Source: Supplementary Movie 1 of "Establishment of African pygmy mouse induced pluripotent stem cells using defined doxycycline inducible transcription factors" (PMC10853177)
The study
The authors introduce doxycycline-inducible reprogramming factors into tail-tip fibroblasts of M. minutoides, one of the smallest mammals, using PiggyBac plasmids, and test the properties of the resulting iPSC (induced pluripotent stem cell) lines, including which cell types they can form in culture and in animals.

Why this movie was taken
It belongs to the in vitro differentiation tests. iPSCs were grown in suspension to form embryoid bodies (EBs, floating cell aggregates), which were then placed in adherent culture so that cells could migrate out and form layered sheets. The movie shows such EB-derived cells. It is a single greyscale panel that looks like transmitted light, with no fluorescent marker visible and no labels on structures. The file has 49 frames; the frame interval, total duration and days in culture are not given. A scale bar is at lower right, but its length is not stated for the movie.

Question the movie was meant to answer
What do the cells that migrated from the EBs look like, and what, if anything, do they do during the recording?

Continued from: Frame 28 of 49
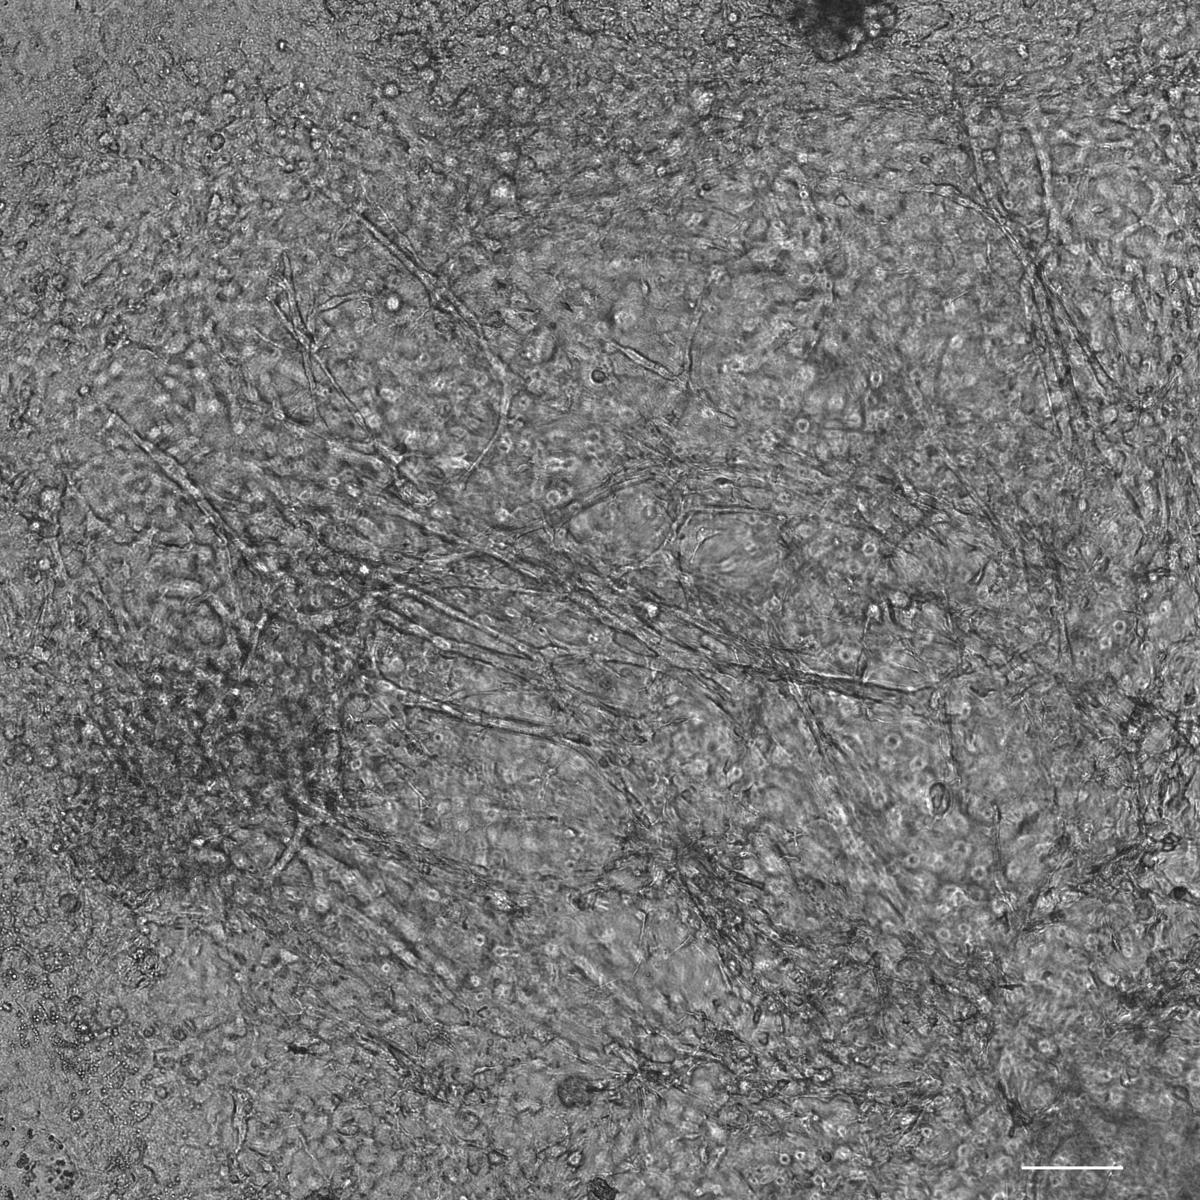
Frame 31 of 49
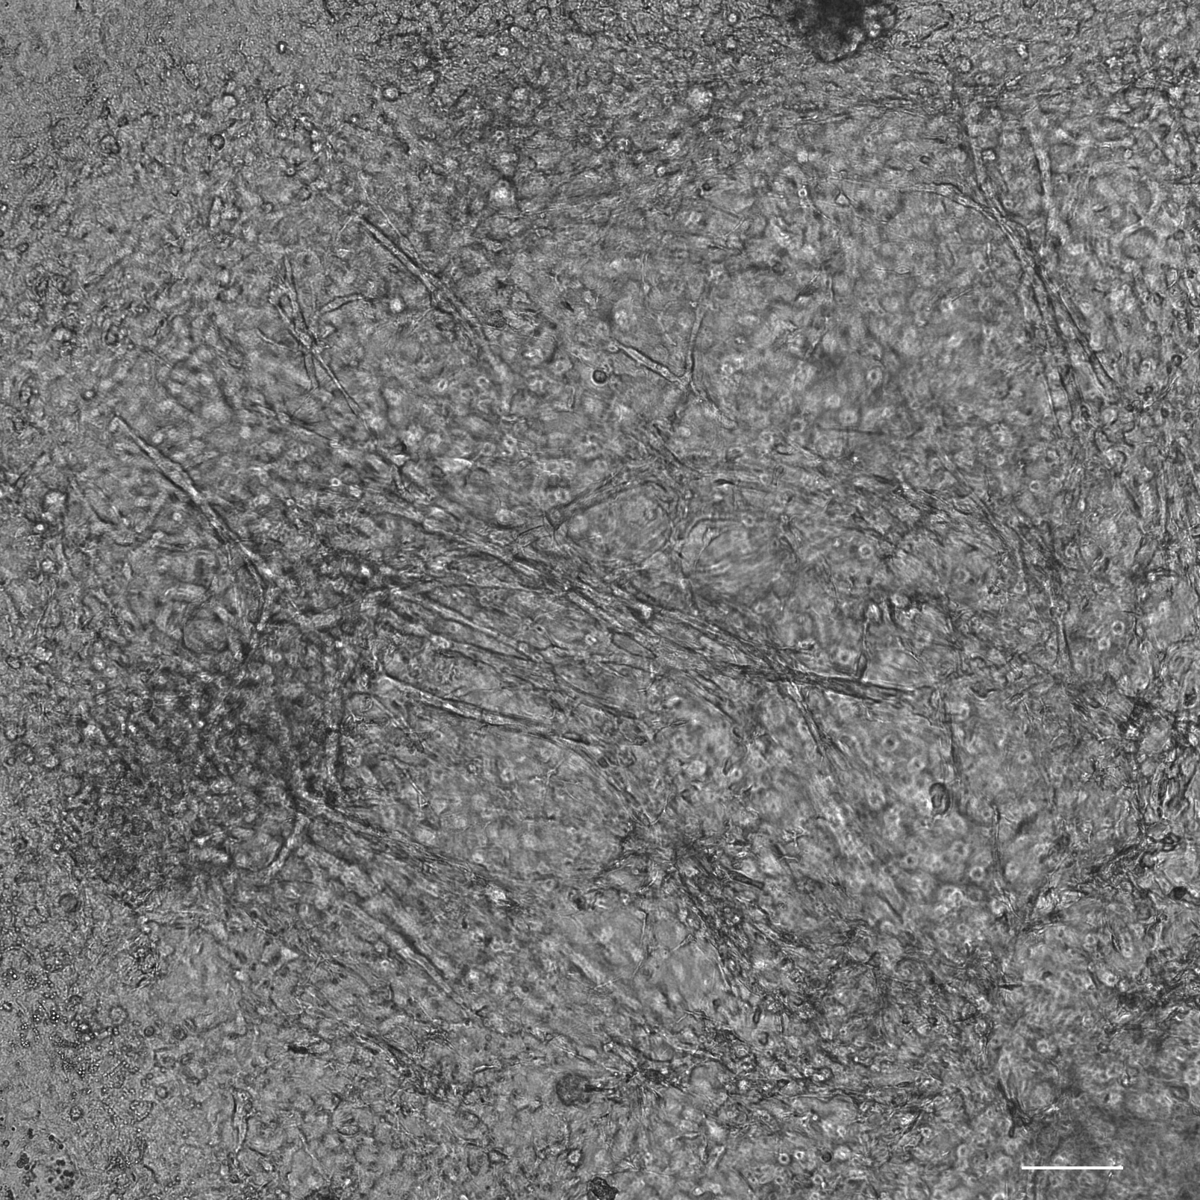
The outgrowth is beating again, and the rhythm still seems to be speeding up. The tissue rests almost still through frame 30. In frame 31 the long fibre above the dark cell mass shifts down and inward, and the bundle root on the mass's lower edge jumps upward. The upper-left fibre's curved lower end and the small spiky cell fade as the sheet tilts.

This frame catches the beat earlier than frames 10, 18 and 25 did. Tissue near the mass has made only about two-thirds of its usual pull, while the tissue between the clump at the top edge and the central bundle has scarcely moved and the upper-right bundle has not shortened. Contraction therefore starts by the mass and reaches the far tissue later.

The gaps between beats have been about nine, eight, seven and now between six and seven frames, so a steady rate looks wrong, unless frames were unevenly spaced. Release still takes about three frames, so mainly the rest is shortening. The pacing cells probably depolarise to threshold sooner, perhaps through warming or altered calcium handling, though this is a guess. Both cardiac cells and immature myotubes can change rate, so identity stays open.

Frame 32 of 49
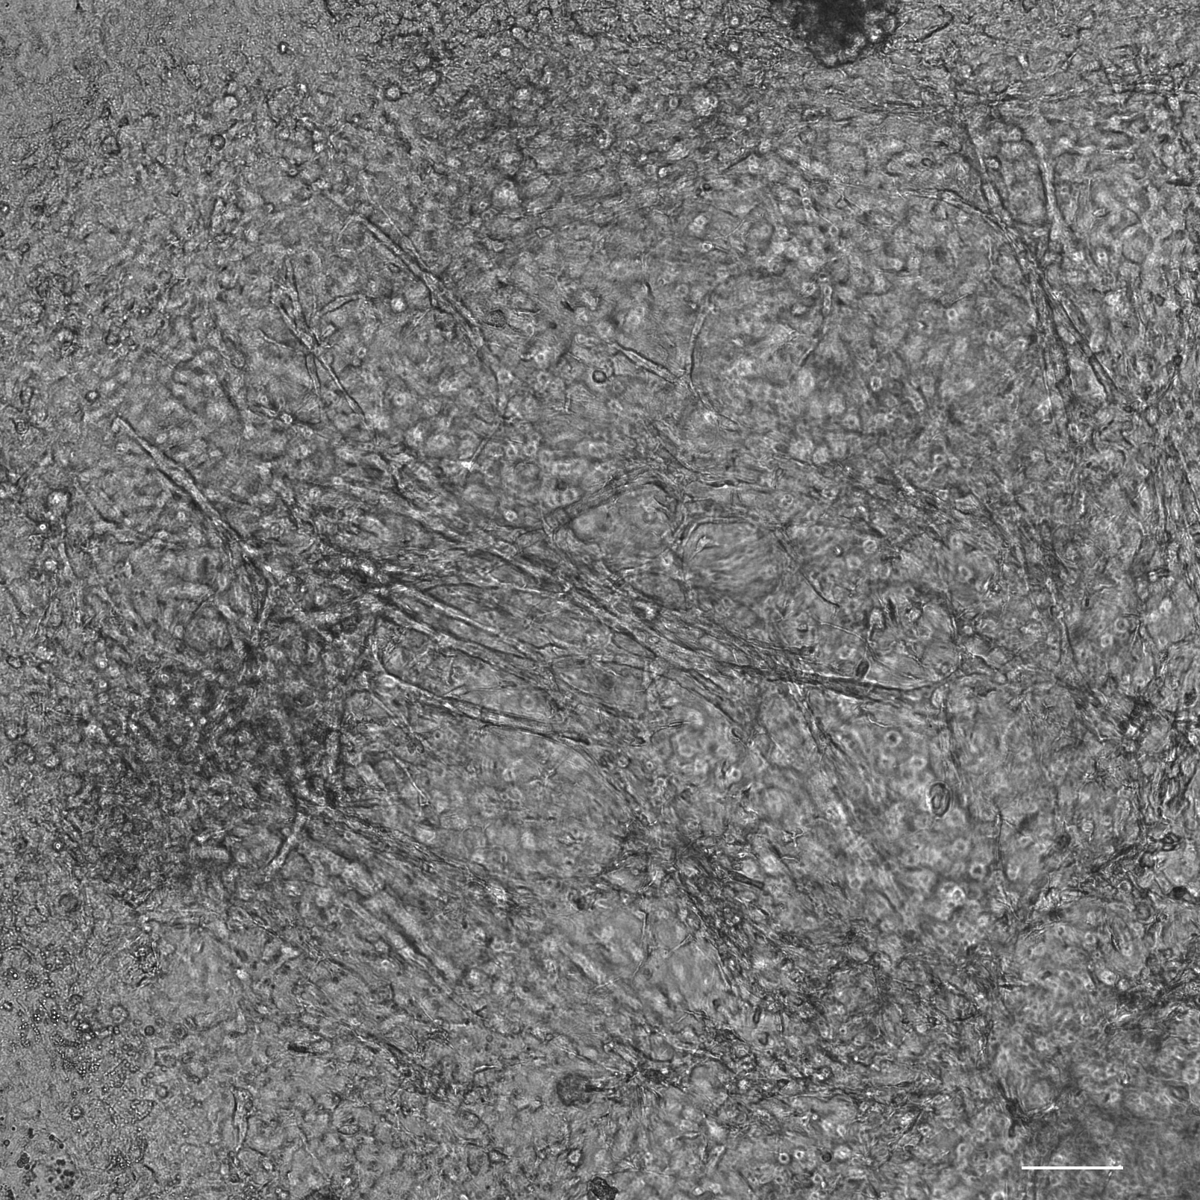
The contraction caught early in frame 31 has now completed and reached the far side of the outgrowth. Around the dark cell mass the long fibre and the bundle root on the lower edge move further inward, to their full displacement. The larger event is between the clump at the top edge and the central bundle, where tissue that had barely moved in frame 31 jumps toward the bundle by about a seventh of the scale bar's length in one frame, taking the clump a short way with it. The upper-right bundle shortens by about 5%, while the upper-left fibre is stretched by about 4%.

The slender fibre toward the upper right and the short fibre beside the central bundle sharpen, so the sheet tilts as well. The same fibres sharpened one frame after the pull in earlier beats, so this is tied to the beat and not to refocusing.

Shortening of a bundle far from the mass, after the mass has already pulled, suggests a second, later contracting patch, probably triggered by excitation spreading through coupled cells or by the stretch itself. Purely passive transmission through matrix is less likely but not excluded.

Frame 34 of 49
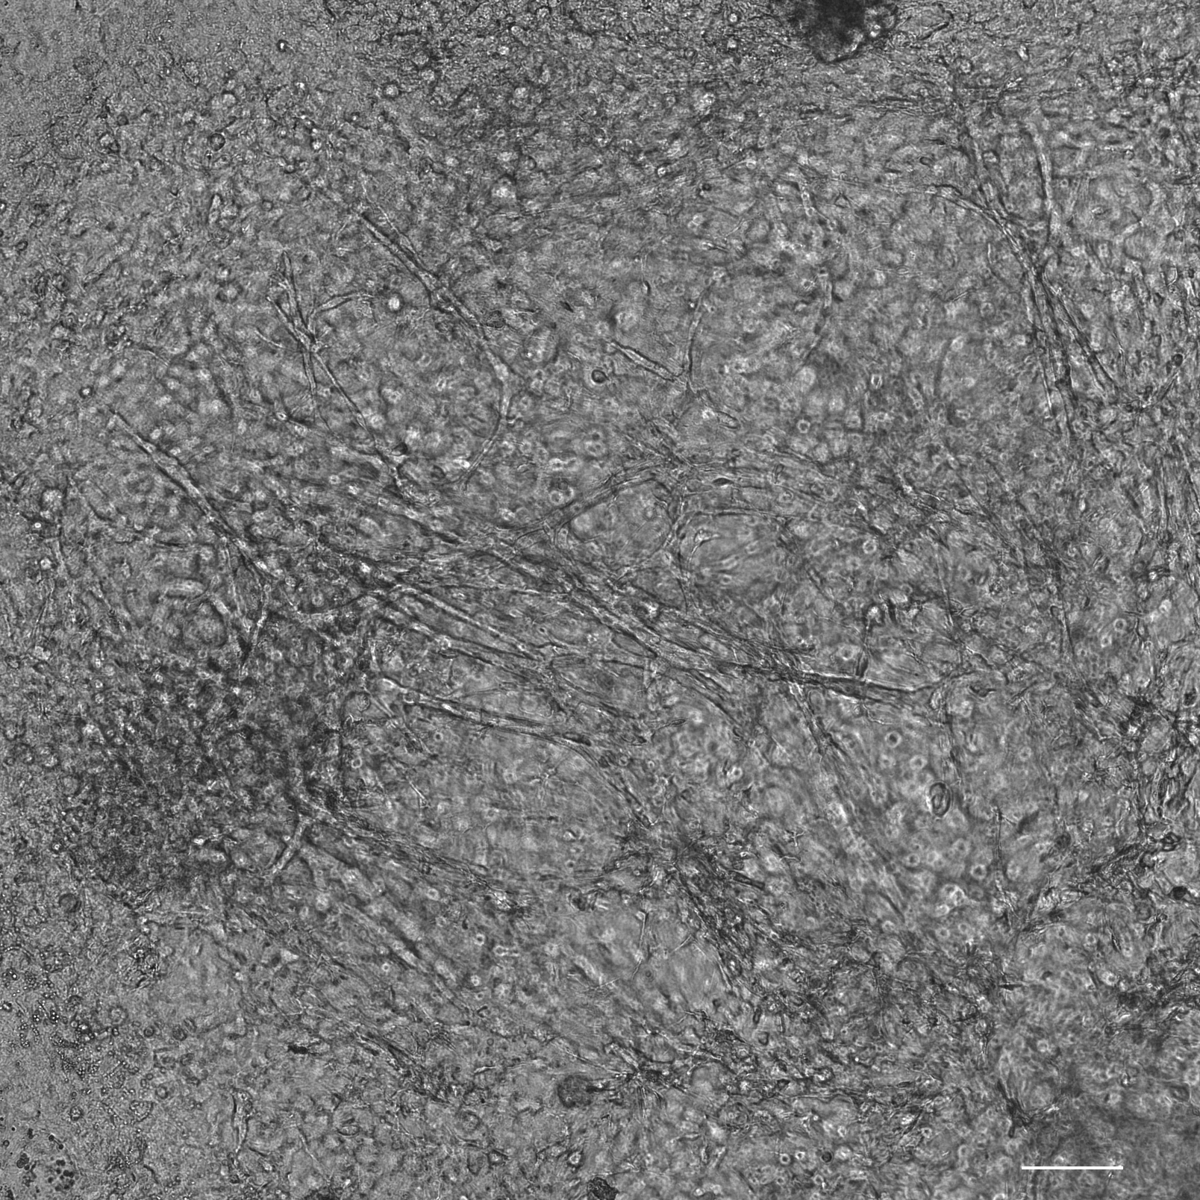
The contracting tissue is relaxing, completing the fourth pull and release with the same course as before. From frame 32 through 34 the long fibre above the dark cell mass slides up and outward while the bundle root on the mass's lower edge drops, undoing most of the inward step. The layer also tilts back: the upper-left fibre's curved lower end sharpens in frame 33 and is clear by 34, and short fibres surface at the mass's upper edge as they did in frame 27.

The far tissue holds longer. Between the clump at the top edge and the central bundle it stays fully displaced through frame 33, when the mass is already letting go, and has recoiled less than half-way by 34. So both its pull and its release come later.

Near the mass, recovery again takes about three frames although the beats have come closer together. At this sampling, then, calcium removal and elastic recoil show no large change, which supports a shortened rest as the source of the faster rate. If the quickening continues, the next pull should arrive around frame 36 or 37. The muscle type stays open.

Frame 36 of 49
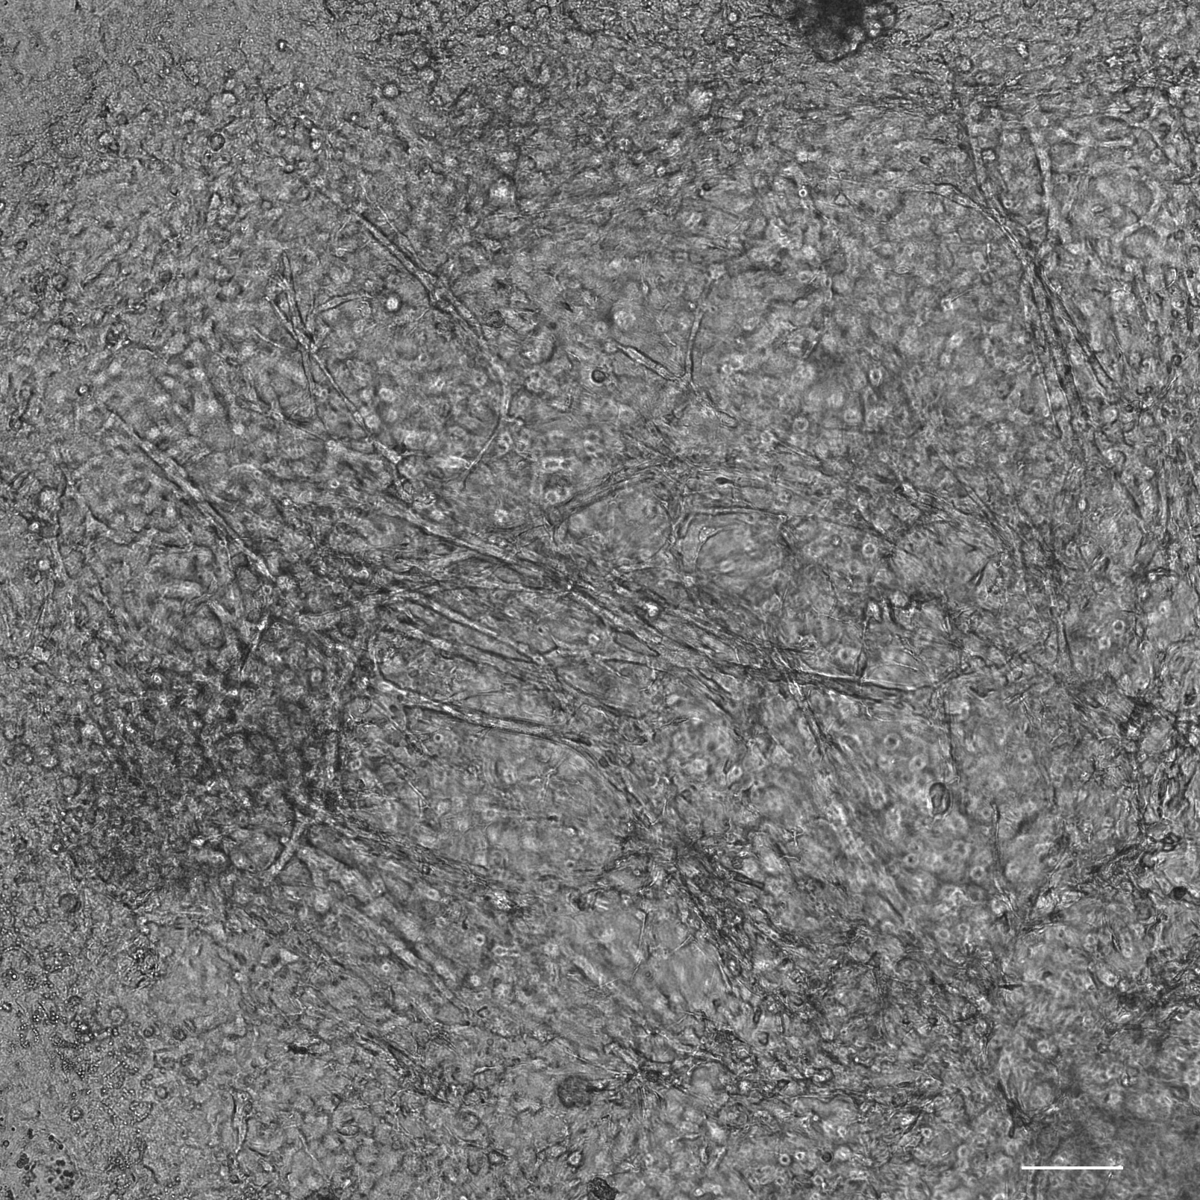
The contracting tissue is resting between beats, and no new pull has arrived by frame 36, five frames after the last one began. The long fibre above the dark cell mass and the bundle root on the mass's lower edge move little, and the upper-left fibre's curved lower end stays sharp, so the sheet is in its relaxed posture. The cells are probably between calcium releases, with myosin largely disengaged while the pacing cells drift back toward threshold.

Away from the mass, the late recoil finishes. The tissue between the clump at the top edge and the central bundle slides back by about another 7% of the scale bar's length, nearly all of it by frame 35, and the upper-right bundle returns close to its resting length. The slender fibre that surfaced there in frame 32 fades as the layer tilts back, while the forked fibre nearby keeps its junction. The far tissue thus relaxes about one frame behind the mass, as it contracted. A pull at frame 37 would make the interval six frames, so further quickening isn't shown.

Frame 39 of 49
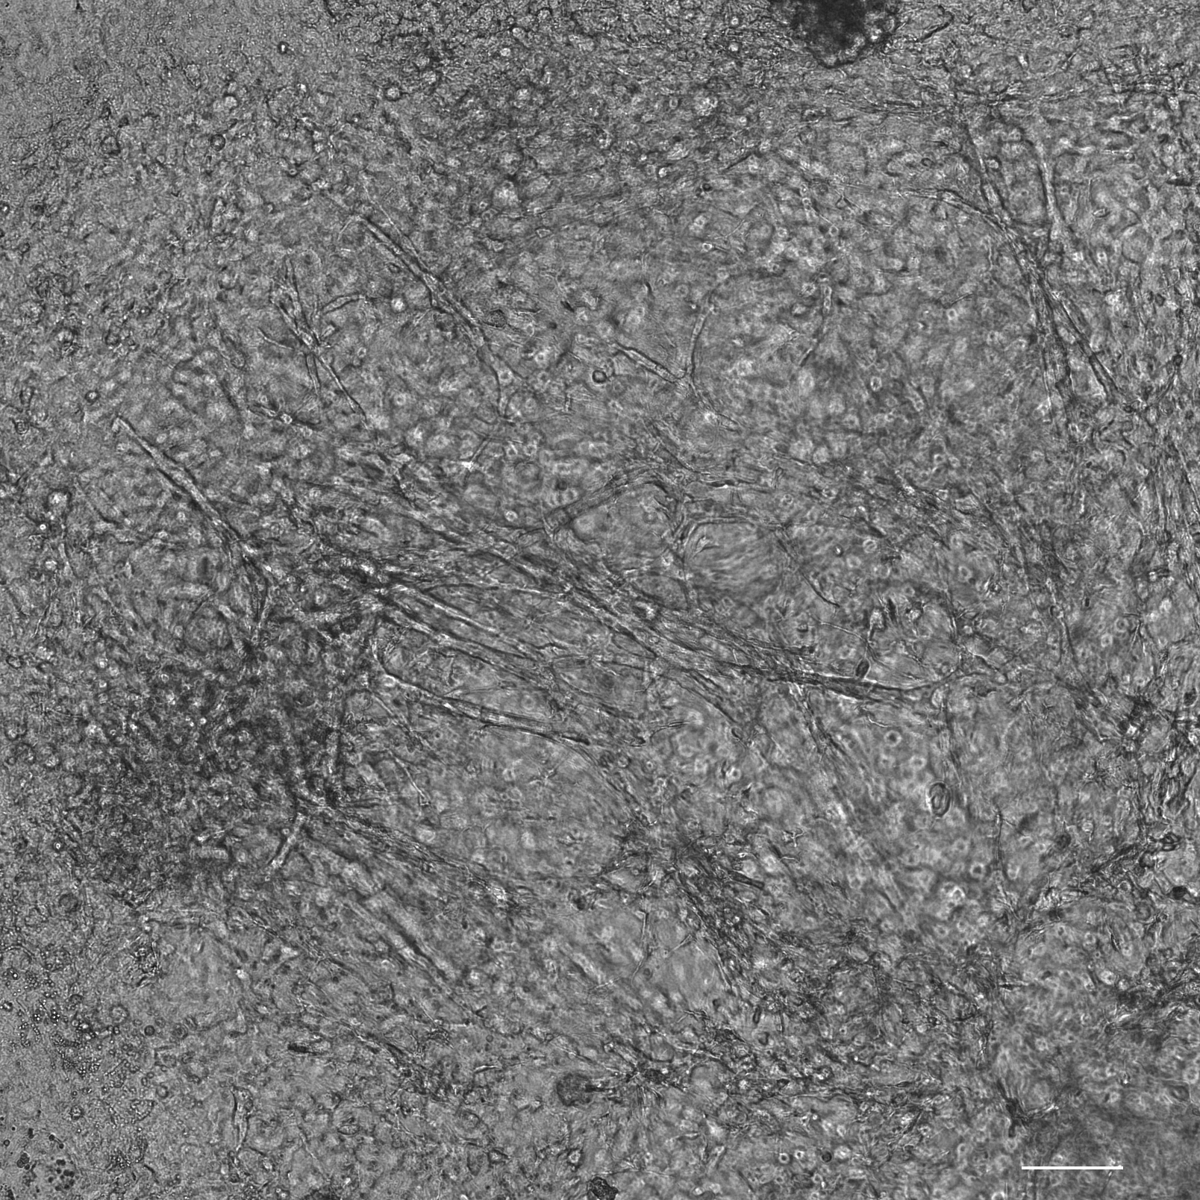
The outgrowth has beaten again, a frame later than continued quickening would give. It rests almost still through frame 37, then in frame 38 the long fibre above the dark cell mass steps down and inward, the bundle root on the mass's lower edge moves up, and the upper-left fibre's curved end fades. The far tissue has barely begun to move, so frame 38, like frame 31, catches the beat early. The gap is seven frames, against about six and a half before, so the quickening seen up to frame 31 has levelled off. Spontaneous depolarisation rarely reaches threshold after exactly the same delay, and the pacing cells' excitability may also drift.

In frame 39 the tissue around the mass completes its pull, and the tissue between the clump at the top edge and the central bundle jumps toward the bundle by about a seventh of the scale bar's length as the upper-right bundle shortens by about 5%. The short fibre beside the central bundle and a slender fibre toward the upper right resurface. All this repeats frames 31 and 32, so each beat probably follows the same path from the mass to the far tissue. Cardiac versus skeletal identity stays open.

